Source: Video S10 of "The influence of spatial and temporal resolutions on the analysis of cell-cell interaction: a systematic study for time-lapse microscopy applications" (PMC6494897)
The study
The authors track immune cells near a target cancer cell, in simulated videos and in real organ-on-chip co-cultures, and measure motility and interaction at different image resolutions and frame rates.

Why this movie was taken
It is one of six regions of interest (Videos S6-S11) from the control (untreated) chip experiment. Human BT474 cells (HER2+ breast cancer line) and PBMCs (peripheral blood mononuclear cells from healthy donors), seeded about 1:10, are embedded in a 3D collagen I gel in a microfluidic chamber. Transmitted light, no labels, greyscale, single panel. The crop is centred on one target cancer cell; the paper does not identify the other individual cells in the frame. Images were taken every 20 s for 3 h, at 0.454 µm per pixel (field about 137 µm wide if the file is not rescaled). No clock or scale bar is printed. The 541 frames fit 3 h at 20 s, but only about half are distinct, so the true interval between distinct images is unsure.

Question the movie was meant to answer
How do immune cells move around an untreated cancer cell, and do they stay near it, and for how long?

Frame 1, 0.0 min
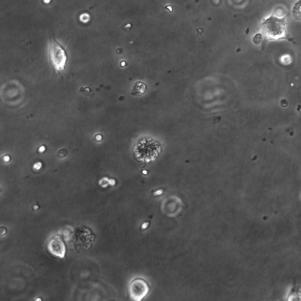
This is a small tumour-immune ecosystem: BT474 breast cancer cells and roughly tenfold more blood mononuclear cells, mostly lymphocytes with some monocytes, share a collagen I gel. Cancer cells of this line are epithelial and usually move little, whereas leukocytes in collagen typically crawl by actin-driven shape change, squeezing between fibres with weak adhesion and pausing when receptors engage another cell. With no drug present, the movie probes that baseline: whether immune cells meet the target by chance, linger or move on.

The target, at the centre, is a large, rounded, isolated cell with no visible protrusions. Its coarse, dark, granular interior lacks the smooth refractile rim of the teardrop-shaped cells nearby, so it may be stressed or dying, although abundant vesicles could look similar; a second granular cell sits in a cluster with one of those teardrop cells. The small, compact, refractile bodies are probably lymphocytes, though some could be debris. One lies just below the target without clear contact, and two elongated ones farther off may be polarised for crawling. A larger cell near the upper corner already has rounded neighbours against it. Blurred, ringed cells lie at other depths, so apparent closeness need not mean contact. Motility cannot be judged yet.

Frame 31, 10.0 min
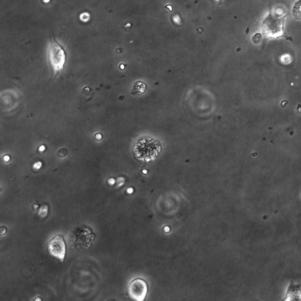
A subset of small cells is now clearly motile, moving in short runs broken by pauses, while the target stays put and gains no neighbour. The two elongated cells below it were indeed polarised: one crawled sideways about 13 µm and the other veered away about 10 µm, both at a few µm/min (if scale and timing hold). Both then rounded up and stopped, the first by about 5 min and the second by about 7. That fits lymphocyte-like amoeboid migration, probably actin-driven polarity collapsing at each pause.

In the nearby pair, the duller partner slipped past its bright neighbour to the opposite side between about 8 and 10 min, so their apparent contact may be brief or only overlap in depth. The pale cell between the teardrop and granular cells also left after about 7 min, and is probably the one now farther out.

The bright body below the target has not moved, suggesting a resting or dead cell, or debris. So far there is no evidence of attraction to the target.

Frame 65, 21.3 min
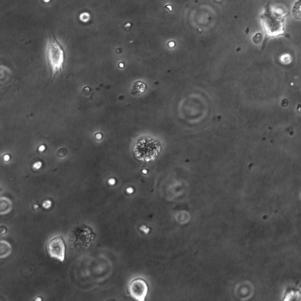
The motile leukocytes are patrolling: they run, turn and stop, and none stays at the target. The dull cell of the nearby pair left its bright neighbour, brushed past a second bright cell at about 12 min, turned by 14 min and ended about 30 µm away, averaging roughly 4 µm/min. It blurred into a ring, so it was probably also climbing or sinking through the collagen. Both bright cells it passed stayed put, so these contacts, if real, formed no lasting adhesion.

A round cell below the target, stationary since about 7 min, elongated by 19 min and crawled some 10 µm sideways. Its rounding was therefore a reversible pause, probably until actin polarity re-formed.

The out-of-focus ringed cells are moving too, so many are likely leukocytes at other depths. One came within about 15 µm of the target's centre in projection near 18 min, then moved off. The target kept its position and granular texture, with no sign of capture or attraction.

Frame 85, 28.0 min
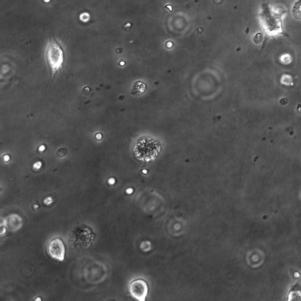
Leukocyte traffic around the target continues as dash-and-pause movement, and the closest movers are leaving. The clearest example is an out-of-focus cell near the lower edge, which stretched out and covered about 12 µm between 22 and 24 min, roughly 9 µm/min if the timing holds, then rounded up and has barely moved since. That suggests a brief burst of polarised actomyosin activity.

Near the target, one ringed cell drifted past underneath, about 20 µm from its centre in projection, without stopping, while another above moved from about 28 to 40 µm away. The irregular bright cell farther below held still until about 24 min, then moved some 8 µm away, rounding and dimming, probably as it changed depth.

Elsewhere, a cell entered from the edge by 27 min and now lies beside a stationary bright round cell, and two cells converged at the opposite edge. Whether these are real contacts is unclear. The target and the small body below it are unchanged, so movement still looks like unguided search rather than recruitment.

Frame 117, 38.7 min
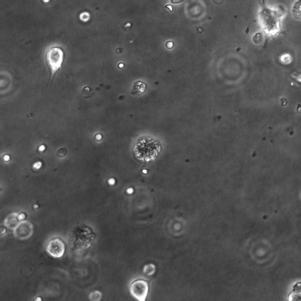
Leukocytes keep searching the collagen, and their contacts range from a brief touch to several minutes, none with the target. The small bright cell left of the target's lower side breaks its pause, darts to two stationary bright cells by about 31.7 min, doubles back, elongates and rounds up beside the ringed pair at the edge by 38.7 min. It covers at least 50 µm (up to roughly 8 µm/min) but ends only about 14 µm from its start, as expected for repeated repolarisation without a sustained guidance cue.

The newcomer beside the bright round cell passes to its far side, returns to touch it between about 34 and 36 min, then crawls to the edge of the field, so that association was transient. The irregular bright cell that had left the area below the target reaches the lower teardrop cell by about 32 min and stays there, possibly adhering, or simply pausing.

The teardrop cell near the second granular cell retracts its point and rounds, so it is alive and remodelling its cortex. A blurred cell now overlaps that granular neighbour, perhaps at another depth. Around the unchanged target, one blurred cell moves away while another wanders below, turns back and remains about 25 µm off.

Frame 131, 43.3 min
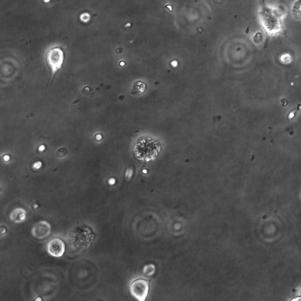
A small leukocyte has just turned toward the target, but has not reached it. It rested below the target until about 40 min, then elongated, passed a stationary bright cell and crawled about 8 µm, ending roughly 14 µm from the target's centre, just short of its edge in projection. It dimmed on the way, so it may be at another depth. A blurred cell that had been lingering below withdrew from about 24 to 35 µm, so there is still no consistent attraction, and the target is unchanged.

Another small cell above elongated, briefly moved away, then reversed and rounded up about 9 µm nearer. Such a turn suggests the actin-rich front re-formed on a new side.

The ringed pair has split: one moved about 8 µm toward the rounded former teardrop cell, while the small bright visitor stayed over the other, possibly adhering. The small cell at the lower teardrop has now remained about 11 min, which strengthens adhesion as an explanation, though a resting cell would look the same.

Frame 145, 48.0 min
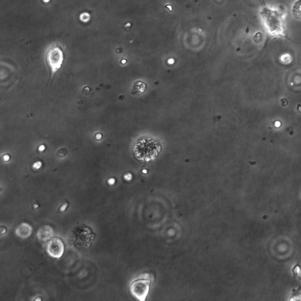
The leukocyte that had turned toward the target stopped short: it rounded up by 44 min and stayed about 15 µm from the target's centre, so proximity has not become contact. The target is unchanged, and a blurred cell below has drifted back from about 35 to 29 µm.

The small visitor left its ringed host after about 45 min, slipped out as a thin, elongated body and crawled about 18 µm in 3 min, roughly 6 µm/min if the timing holds. This makes their association, at least 6 min long, reversible, whether adhesion or a pause. The host moved about 8 µm back toward its former partner, which now overlaps the rounded former teardrop cell.

By contrast, the small cell at the lower teardrop loses its round outline after 46 min and appears flattened along that cell's shoulder. After about 16 min together, this favours adhesive spreading, though it could be sliding over or under.

Near the far edge, another leukocyte crawled about 8 µm, mostly before 45.7 min, then paused.

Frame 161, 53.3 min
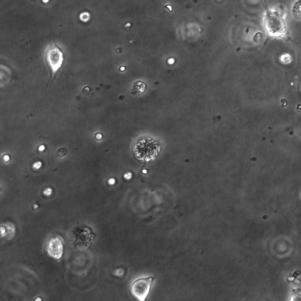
Contacts in this gel keep proving reversible. The small cell at the lower teardrop slid across that cell's upper margin to the opposite shoulder, came off by about 50.7 min and now sits some 12 µm away, so its roughly 18-minute stay did not become stable adhesion and the earlier flattening was the start of this slide. The host has drawn out a small point at the shoulder the visitor left, probably a local cortical response.

The partner beside the rounded former teardrop cell sharpened against it by 49.7 min, then from 51.7 min merged its outline into it. It probably climbed over or under, though adhesion or cell-in-cell entry cannot be excluded. Its former partner moved about 7 µm onto a small cell at the edge.

The former visitor turned sideways and rounded up by 50.7 min, while the leukocyte level with the target, resting far to one side, elongated and crawled out of view by 52 min.

Two blurred cells converged below the target, about 23 µm from its centre. The nearby rounded leukocyte has waited about 9 min without contact, and the target remains unchanged.

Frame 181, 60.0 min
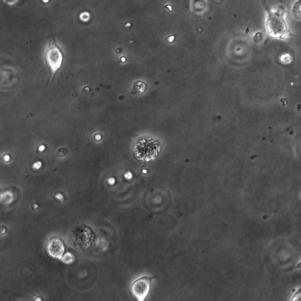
The contact that looked like a merger has come apart, because the leukocyte lost within the outline of the rounded former teardrop cell re-emerges. A crescent appears on that cell's lower flank by 59 min, then a distinct, round small cell by 60 min, if it is the same one. After about 7 min of overlap, this favours sliding over or under, though brief internalisation and exit remain possible. Its host looks intact.

Its former partner left the small cell at the edge and crawled about 15 µm, blurring as it probably changed depth. The cell that had peeled off the lower teardrop approached, turned, and now lies blurred beside the second granular cell, so contact is unproven.

Above the target, a resting leukocyte elongated and covered about 8 µm between 56.7 and 57.7 min, heading away, then slowed, consistent with a burst of actomyosin-driven motility.

The two blurred cells below the target separated; one remains about 24 µm off. The nearby rounded leukocyte has now waited some 16 min, and the target is unchanged.

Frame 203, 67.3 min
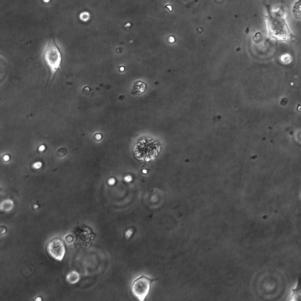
The leukocytes are still exchanging brief contacts around the former teardrop cell rather than gathering at the target. A small leukocyte that had been resting above this cluster, probably the former visitor, elongated and crawled about 20 µm in roughly 3 min. It squeezed between the former teardrop and the second granular cell, rounded up there by 63.7 min and has stayed, perhaps adhering or just pausing in the gap.

The leukocyte that re-emerged at 60 min separated by 61.3 min and is now about 9 µm farther out, confirming that its stay was reversible. Its host has regained a pointed end near the old contact, so this living cell is reshaping its cortex again, possibly after being tugged.

The blurred cell beside the granular neighbour sharpened, probably as it changed depth, then moved off by over 10 µm, so any contact was temporary.

Near the target, the waiting leukocyte shifted only 1–2 µm in its 23-minute pause, and two blurred cells linger below. The target is unchanged.

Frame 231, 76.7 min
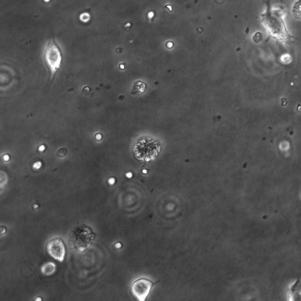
The leukocytes again make reversible contacts around the former teardrop cell. The leukocyte that left it earlier crawled back, touched the pointed end by 72 min, overlapped it at 73.7 min, then slid around and came free by 76.7 min. This repeat visit suggests a local search with weak, renewable adhesion; chance re-encounter is equally possible. The host stayed intact.

The small leukocyte in the gap held for about 10 min, then lost its round outline at 75 min and left the gap. A new bright patch at the second granular cell's lower edge may be this leukocyte passing over or under it.

Near the target, the waiting leukocyte briefly stretched at 75 min and rounded up only about 2 µm closer, as if a polarisation attempt failed to become a run. Of the blurred cells below, one drifted from about 23 to 28 µm away and the other kept its distance.

The large cell near the upper corner lost its crisp lower margin and became ragged, so it is probably remodelling its adhesions. The target is unchanged.

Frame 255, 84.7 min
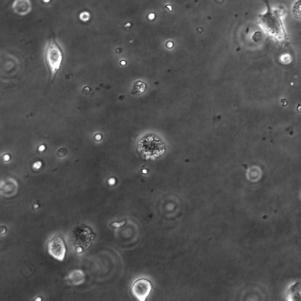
The target has its first apparent visitor. The leukocyte that had waited below it for over half an hour repolarised, stretched sideways at 78 min, turned by 79.3 min and reached the target's lower edge, rounded, by 82 min. Its failed stretch at 75 min was therefore only a delay. By 83.3 min it is lost against the target's flank, where a lump appears, and at 84.7 min it is no longer distinct. It is probably flattened on, over or under the target; entry cannot be excluded. The normally immobile target shifted about 2 µm away from that side, consistent with mechanical contact. It remains granular, with no visible damage, and one visit does not prove attraction.

The patch on the second granular cell resolves into a small round cell that persists, supporting passage from the gap. The former teardrop's repeat visitor crawled about 13 µm off. One blurred cell below the target withdrew to about 40 µm, and another leukocyte, repolarised after 80.7 min, now lies beside it in projection.

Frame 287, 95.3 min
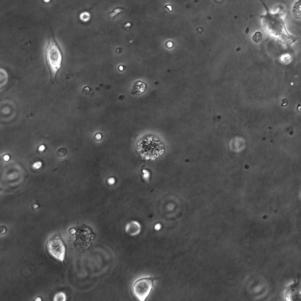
The target's first visitor lets go. A small leukocyte, probably the one lost against its flank, reappears at the lower edge by about 85 min and is clear of it by about 87 min. The association therefore lasted roughly 5 min, which makes lasting entry unlikely. The leukocyte then crawls almost straight away for nearly 30 µm at about 3 µm/min, dimming and brightening as it probably changes depth. It is round again at 95.3 min. The target is still granular and intact, so one brief touch brought neither capture nor visible killing.

As this cell leaves, a second leukocyte travels toward the target from the blurred cell below. It stops against the small stationary body by 93.7 min, just short of the target's edge. This could mean weak guidance, but opposite runs along the same corridor also fit random search.

The small cell on the second granular cell crawls around it, through the gap beside the former teardrop, and rounds up on the opposite flank, suggesting surface-guided movement. Above the target, a resting leukocyte repolarises after 91.7 min and runs about 16 µm.

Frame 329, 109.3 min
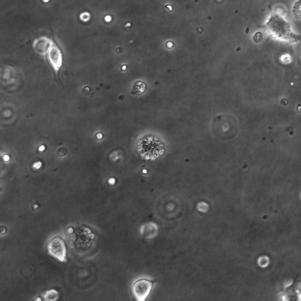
The immune cells keep searching beside the target without being held by it. The second leukocyte pauses against the small stationary body, elongates, backs about 8 µm away, then reverses and returns by 104.7 min. It next slides past the body and skirts the target's lower flank, where its outline meets the target's edge in projection for under a minute at about 106 min, and ends, dim and irregular, about 16 µm from its centre. This looks like repeated re-polarisation; local retention is possible, but sustained guidance is not evident. The first visitor meanwhile turns and circles about 35–43 µm from the target without going farther, its compact outline becoming ringed, probably as it changes depth. The larger ringed cell below comes about 7 µm nearer the target until 100 min, then retreats.

The longer associations are elsewhere. A ringed leukocyte-like cell approaches the upper teardrop cell and sharpens against it by 109.3 min, now probably at a similar depth. The small cell on the second granular cell dips into the gap and returns, still following its flank after about 30 min, which favours weak adhesion. The large corner cell has smoothed its ragged margin and withdrawn a thin process. The target is unchanged.

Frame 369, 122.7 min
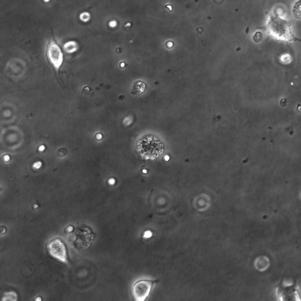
The target is visited again, and by the same leukocyte. The first visitor, which stayed in view throughout, crawls back about 40 µm along a bent path at roughly 3 µm/min, sharpening as it probably returns to the target's depth. It pauses between 114 and 116 min, meets the small stationary body by 120.3 min, then reaches the target's lower edge by about 121.3 min and slides along the flank, where it is round at 122.7 min. It appears to touch, but adhesion needs more time to judge. The target is unchanged.

Guidance remains unproven, because one returning cell could also be retracing a collagen path or turning by chance. A blurred leukocyte passes the target and stops about 35 µm from its start, where the returning cell had set out. The earlier second leukocyte leaves the lower flank after 118 min and skirts upward, still about 16 µm from the target's centre. Another cell below retreats until 116 min, then reverses, trailing a rear lobe, as expected of repolarisation.

At the upper teardrop, the leukocyte disappears into its outline around 118 min and emerges opposite by 122.7 min, so it probably slid over or under its intact host.

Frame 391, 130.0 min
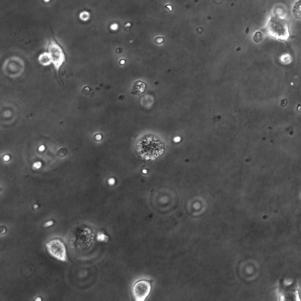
The returning leukocyte lets go of the target after about 3 min, a shorter touch than its first visit. From about 123.7 min it stretches out and dims against the lower flank, is clear by 125 min, backs off to about 18 µm from the target's centre by 126.3 min, then reverses and passes along the flank, leaving a small gap. Repeated turning so close could mean weak local retention, but no lasting adhesion forms. The leukocyte above retreats from about 16 to 21 µm and reaches the small granular cell by about 128 min, blurring beside it, probably as it changes depth. The target is unchanged.

The second granular cell exchanges partners. Its companion, there for over 50 min if the same cell, elongates and leaves after 128.7 min, covering about 10 µm in little more than a minute. That quick exit argues against a permanent bond. Another leukocyte, lobed and irregular, crawls about 20 µm from below to the opposite flank, perhaps by coincidence.

At the upper teardrop, the leukocyte turns back at about 125 min, crosses the host again and emerges on the far side by 130 min, further supporting passage over or under it.

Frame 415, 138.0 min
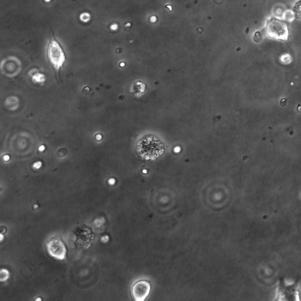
Leukocytes are still repolarising, moving briefly and resting, and the one beside the target now stays close without visible contact. It stretches more than once, slides about 5 µm along the target's flank and is round again by about 133 min, then holds about 13 µm from the centre, leaving a small gap. This could be weak local retention or just another pause. The target is unchanged.

The leukocyte that crossed the upper teardrop deforms against its host, comes free by 132.7 min and lingers below it, turning back after 135.3 min. The host stays intact, so their repeated association was reversible.

At the second granular cell, the "lobed" arrival now looks like two overlapping leukocytes, correcting my last note: they alternately overlap and separate, then sit apart beside it. A former neighbour, probably its departed companion, crawls about 20 µm to the edge in 4 min.

Above the target, one leukocyte runs about 10 µm away and rounds up. The nearer one sharpens against the small granular cell, stays beside it for about 6 min, then slides onto it after 137 min and is lost in its outline by 138 min, probably over or under it. A round cell also appears against the large corner cell.

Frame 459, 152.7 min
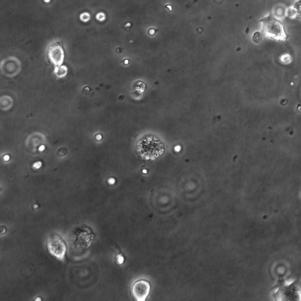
Leukocytes keep revisiting cells near the target while the target itself recruits no stable partner. The leukocyte below the upper teardrop crawls back to its lower tip by about 141 min, overlaps it from about 143 min and is barely distinguishable at 145.3 min. It re-emerges at the same end by 147.7 min, draws away to a bare touch at about 150.7 min and overlaps the tip again by 152 min. The host's drawn-out tip shortens and rounds against it, suggesting adhesion and local cortical remodelling, without visible damage.

At the second granular cell, the paired bodies part after 141 min, one still on the granular cell, and a faint strand links them from about 144 min. By 147.7 min they form one drawn-out body some 13 µm long, whose inner end lets go and recoils outward, leaving only a thin tail. Nothing distinct remains on the granular cell, so they may be one cell whose rear (uropod) had stuck, or two leaving along one track.

Above the target, a ringed cell emerges beside the small granular cell by 138.7 min and stays against it, supporting earlier passage over or under it. A blurred cell below approaches the target from about 38 to 26 µm, then wanders. The adjacent leukocyte has now rested some 19 min without visible contact, so pausing still explains it as well as retention does.

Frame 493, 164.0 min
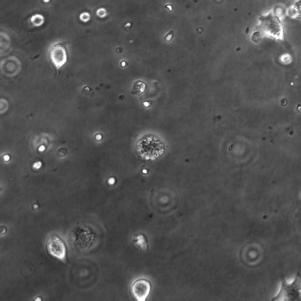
The leukocyte resting beside the target leaves after about 22 min, so its stay was a reversible pause and not stable capture. It edges about 1 µm closer by 156.3 min without visible contact, then elongates and skirts the upper flank, passing about 10 µm from the centre at 157.7 min, close enough for a momentary brush with the target's edge. It rounds up about 19 µm away, just below the small granular cell. Its roughly 3 µm/min run shows that polarised motility was still available. Weak retention remains possible, but the target is unchanged and kept no partner.

At the upper teardrop, the leukocyte crosses the host again from the lower tip, emerges opposite by 158.3 min and crawls off. The host re-forms its point, with fine strands below it that may be retraction fibres or tugged collagen, suggesting mechanical rather than lethal interaction.

A blurred cell passes within about 19 µm of the target, then retreats to 40 µm. The ringed cell circles the small granular cell while blurring, probably changing depth. Above, a long-resting leukocyte elongates and moves about 8 µm after 160.3 min.

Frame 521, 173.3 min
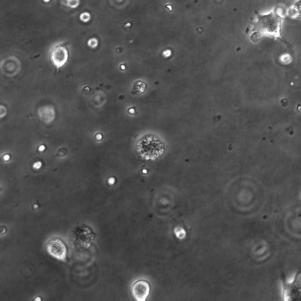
The leukocyte that left the target turns back toward it and fails to connect again. It stretches briefly at 165.7 min, then elongates and comes within about 14 µm of the target's centre at 170.3 min, still short of its edge, before veering sideways and rounding up about 18 µm away. Reversing without contact fits repeated repolarisation better than firm capture, although weak local retention remains possible. The target is unchanged.

Other associations also dissolve. The ringed cell crosses the small granular cell's outline and emerges opposite by 168.7 min, probably having passed at another depth, and ends about 25 µm from its start. Of two bright rounded cells side by side, one breaks away after 167 min and covers about 10 µm in under 2 min, so rounded, resting cells can still switch on motility.

The irregular leukocyte below sharpens, crawls toward the target from about 44 to 36 µm by 171.7 min, then turns away. A blurred cell beside the second granular cell emerges below it, again suggesting passage over or under. The large corner cell reshapes its margin.

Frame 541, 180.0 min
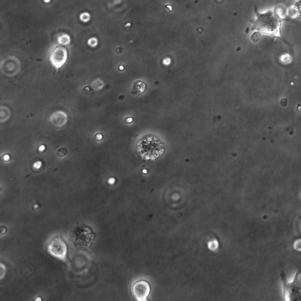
Movement continues to the end of the movie, and the target still has no partner. The leukocyte beside its upper flank briefly elongates around 174 min, moves about 4 µm and rounds up by 176 min roughly 15 µm from the target's centre, again short of its edge. The irregular leukocyte below heads away, from about 41 to 53 µm, stretching and trailing a rear lobe around 177 min, as expected of a polarised cell with a uropod. Ringed cells farther out leave the field or sharpen at its edge, probably as they change depth.

A leukocyte lingering at the upper edge crawls back about 17 µm at roughly 2.5 µm/min and reaches the upper teardrop. It is probably the earlier visitor, which stayed along that edge after leaving, and the movie stops too soon to test adhesion.

Over 3 h, then, immune cells mostly searched, paused and turned back, with few sustained contacts. The target's two clear contacts were by one leukocyte, lasted only minutes and brought no visible damage, yet that cell was usually within about 20 µm. Weak local retention remains possible, but a granular target of uncertain viability may be a poor partner.

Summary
The movie shows a sparse collagen culture in which small leukocyte-like cells, probably mainly lymphocytes, search by stop-and-go crawling. They elongate, run about 10–50 µm at roughly 2–9 µm/min, then round up and later repolarise. This fits actin-driven amoeboid migration, although no molecules are labelled. Unstimulated blood T cells in collagen already make such oscillating, undirected paths (PMC2276041). Many cells also blur and sharpen, so they probably travel in depth.

The granular target stayed nearly still, with no neighbour in contact until about 82 min. A leukocyte that had waited nearby since 44 min then reached its lower flank, was lost against it for under a minute, and was clear by about 87 min. The target shifted about 2 µm during this visit. The same leukocyte, probably, went up to 43 µm away, returned, touched the target again from about 121 to 124.5 min, rested beside it across a small gap from about 133 to 156 min, and then stayed near its upper flank. Longer, repeated associations formed at the teardrop cells and the two other granular cells, and nearly all were reversible. The target looked intact at 180 min.

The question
The movie answers this partly. Immune cells approach the untreated target, pause near it, turn and leave. Clear contacts lasted about 5 min (82–87 min; see 84.7 min) and about 3 min (121–124.5 min; see 122.7 min), both by that one leukocyte. Two passes may have brushed the edge, by a second leukocyte at about 106 min and by the first at 157.7 min. Pauses without contact lasted longer: about 34 min (44–78 min; see 76.7 min) and about 22 min (see 138.0 and 152.7 min).

So contact is brief, but one leukocyte spent most of the movie within about 20 µm of the target's centre, including about 44–91 and 114–180 min; at 180.0 min it lies about 15 µm away. Attraction or weak retention cannot be separated from long rests and random turning with one such cell, two-dimensional views, an identity inferred across the moment it was hidden, and no drug-treated comparison here. All frames differ and movement is even from frame to frame, which supports a steady interval but does not prove its length.

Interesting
1. The target's roughly 2 µm shift during the first visit persists at 130.0 and 180.0 min, while nearby immobile bodies hold position. A leukocyte may have pushed it or remodelled its collagen pocket. I am fairly sure of the shift and moderately sure of the cause. Traction microscopy with beads and fibre imaging would test it.

2. The teardrop cells drew repeated visits and reshaped their tips, notably the upper one between about 109 and 164 min, with probably the same visitor back by 180 min. In two other control regions (Videos S6 and S9) the centred cancer cell has a similar bright rim, and in S9 a teardrop shape, so the teardrops here may be healthier BT474 cells and the granular target an unusual one. Partner viability or surface ligands may set retention, or a leukocyte may simply follow a collagen path. Confidence is low. Lineage, membrane and viability dyes with confocal imaging would identify the partners and separate contact from passage over or under.

3. Some small bodies never moved in 3 h, whereas some leukocytes rested over 30 min and then ran. This could reflect dead cells, different subsets or a switchable resting state. The behaviour is clear; its cause is not. Subset and viability labels with an actin reporter would test it.

